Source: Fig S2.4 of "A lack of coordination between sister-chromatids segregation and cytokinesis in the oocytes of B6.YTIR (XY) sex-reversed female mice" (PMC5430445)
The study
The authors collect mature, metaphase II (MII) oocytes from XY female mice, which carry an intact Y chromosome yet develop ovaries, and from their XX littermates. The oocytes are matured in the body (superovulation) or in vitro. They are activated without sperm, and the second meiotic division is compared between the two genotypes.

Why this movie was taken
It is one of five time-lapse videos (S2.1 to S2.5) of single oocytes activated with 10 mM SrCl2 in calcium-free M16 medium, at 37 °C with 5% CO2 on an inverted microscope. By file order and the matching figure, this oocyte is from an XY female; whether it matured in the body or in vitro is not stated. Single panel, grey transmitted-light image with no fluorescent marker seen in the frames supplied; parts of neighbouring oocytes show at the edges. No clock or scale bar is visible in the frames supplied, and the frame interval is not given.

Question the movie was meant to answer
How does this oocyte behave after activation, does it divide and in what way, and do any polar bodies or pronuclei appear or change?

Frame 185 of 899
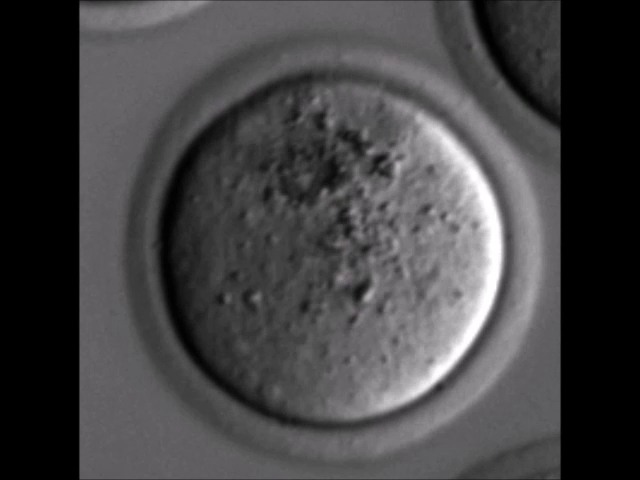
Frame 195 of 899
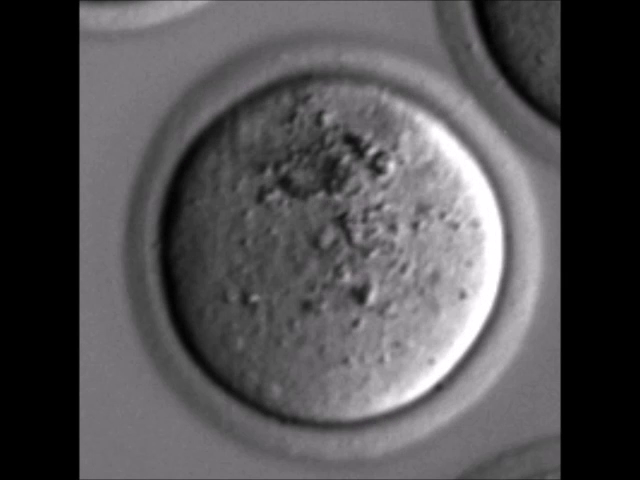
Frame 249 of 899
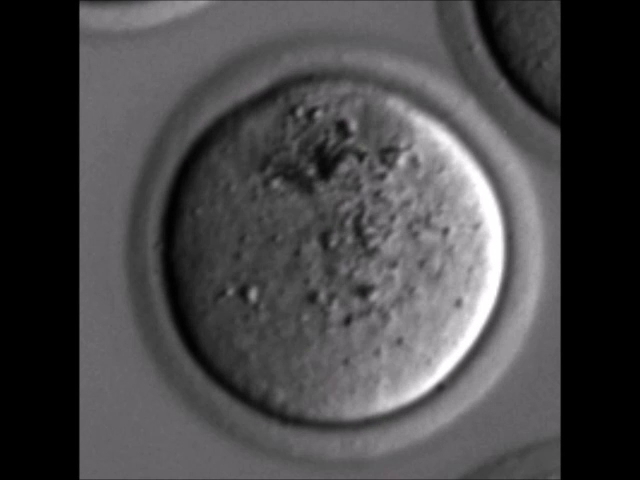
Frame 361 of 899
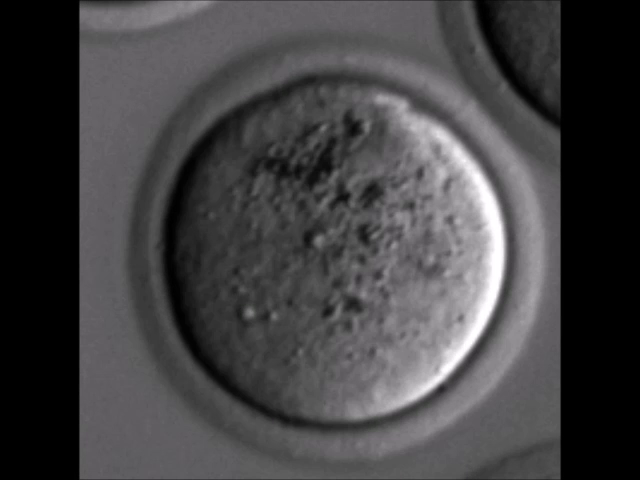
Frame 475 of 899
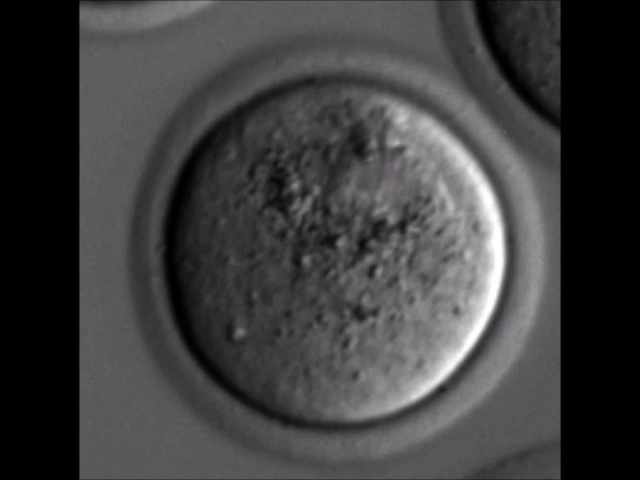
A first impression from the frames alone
A paired cortical indentation frames a polar-body-sized cap, then relaxes without cutting it off. Seen: the egg's outline dips on one side of a low cap by about frame 249. A notch is clear on the other side by about 280-331. Both then relax, the dip first, and the egg stays one round cell. Known: in activated mouse eggs a one-sided furrow precedes the two-sided furrow that pinches off the second polar body. Inference: this egg probably entered anaphase II and started cytokinesis but could not sustain ingression. Such an abortive furrow differs from simple failure to activate and would retain both chromatid sets in the egg. A transient calcium-driven contraction is the main alternative.

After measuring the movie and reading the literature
Egg begins a polar body, then gives up
After activation without sperm, this XY mouse egg dips on both sides of a shallow cap, as if starting to pinch off a second polar body, then smooths out and stays one round cell; one other XY egg in the same paper does something similar while its chromosomes are visibly separating.

When a mature mouse egg is activated, the cortex above its spindle bulges, a furrow dips beside the bulge, and the bulge is pinched off as the second polar body. Did this XY egg, recorded by the authors as failing to make one, start the process?

One limit comes first. Nothing in this movie marks DNA, spindle or contractile proteins. Whether this egg entered anaphase, and what moved its cortex, is untested.

What is seen is a change of shape. The movie contains 98 distinct images. After alignment on the zona and neighbours, the left dip deepens from -0.6 to -3.9 pixels and returns to 0.2; the right notch goes from -1.2 to -4.4 and returns to 0. Scatter is about 0.5-0.8 pixel, and control arcs stay flat. Both sides depart from baseline near frame 249; the left recovers by about 390, the right by about 440. The paired dips and the order of relaxing are confirmed. The notch starts earlier than the first reader said, and the cap is too shallow to call polar-body-sized.

Some measurements cut the other way. The left tracer reads a still deeper dip at frames 11-29, beside the first polar body; the right signal lapses between 369 and 397; and a second depth measure was inconclusive on the left. The first polar body has largely faded by frame 180 and does not reach the notch.

The meaning rests on comparison. Of four other XY movies opened, one repeats it: in S3.2 a cap with two notches appears as chromatids separate, and the egg is round again with both sets retained. Fig. 6, row XY1, prints this at 30 and 40 minutes. That cap is much larger, and the egg had been injected. In the one XX movie opened, a one-sided furrow goes on to a finished polar body. An attempt that regresses is the best reading, about 70%. Cap contraction without chromosome separation is not excluded, because protrusion occurs without microtubules and some XY eggs form many pronuclei from unsegregated chromosomes.

The geometry of cap and shoulder furrows is published for strontium-activated eggs, and retraction of one of two protrusions is normal. The source paper already argues that chromatid separation and cytokinesis are uncoupled. What remains is modest: in 2 of 5 XY eggs viewed, a recorded failure appears to include a start that reverses. Neither its frequency nor any XY specificity can be judged from these movies.

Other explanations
1. Calcium- and myosin-driven cap protrusion without a midzone furrow or anaphase (about 20%). FOR: PMC3179692 reports cap protrusion caused by Ca2+-mediated myosin II contraction, still seen after nocodazole; the cap here is shallow; XY2-type eggs with unsegregated chromosomes and many pronuclei exist. AGAINST: one sustained episode with a sharp notch. Not excluded.
2. First polar body or remnant pressing on the egg (about 5%). FOR: a translucent body overlies the top-left cortex in frames 1-121, the left dip lies near it, and the tracer reads a dip there at 11-29. AGAINST: it has largely faded by about frame 180, and the right notch is away from it.
3. Second polar body made and hidden out of plane (about 4%). FOR: bright lines run inward from the notch site in 405-643, unexplained; the end Hoechst image has a spot near the top. AGAINST: the authors scored none, and the outline closes smoothly.
4. Drift, focus or registration artefact (about 1%). AGAINST: control arcs flat through the event.

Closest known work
Nearest: PMC5430445 (source, opened). Same failure class; Fig. 6 XY1 shows a transient cap in another egg, but regression is neither described nor counted in the parts read.
PMC3179692 (opened at passages): SrCl2-activated mouse eggs show cap protrusion, then one-sided, then two-sided furrows at the cap shoulders. Same geometry; there it ends in abscission, and blebbistatin/ML-7 block the protrusion.
PMC8448345 (opened at passages): two protrusions form at anaphase II and normally one retracts while the other becomes the polar body; with Bi-2536, furrow ingression was abolished and the polar body rate fell to about 3%. Here no polar body remains.
PMC7341875 and PMC6168559 (abstracts only, not opened): furrowing and spindle-driven protrusion in oocyte meiosis.
Left as new: only that this particular XY egg's 'failure' includes a measurable start and reversal of cap and shoulder dips.

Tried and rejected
Drift and focus as the cause: rejected by control arcs. First-polar-body cause: unlikely, as it fades before onset and does not reach the right notch. Hidden polar body: no separate body seen, but bright internal lines at 405-643 remain unexplained. Convex-hull depth: too noisy for the left side and not clearly positive there. In S3.2, image jumps every 18-30 frames suggest focal stacks played in sequence (an inference), so whole stacks were compared. S2.2 is no clean test because its first polar body covers the cortex. The tracer was not run on the other movies, so their comparison is visual; no tool calls remained for it. Literature search was limited to openly licensed papers, five searches.

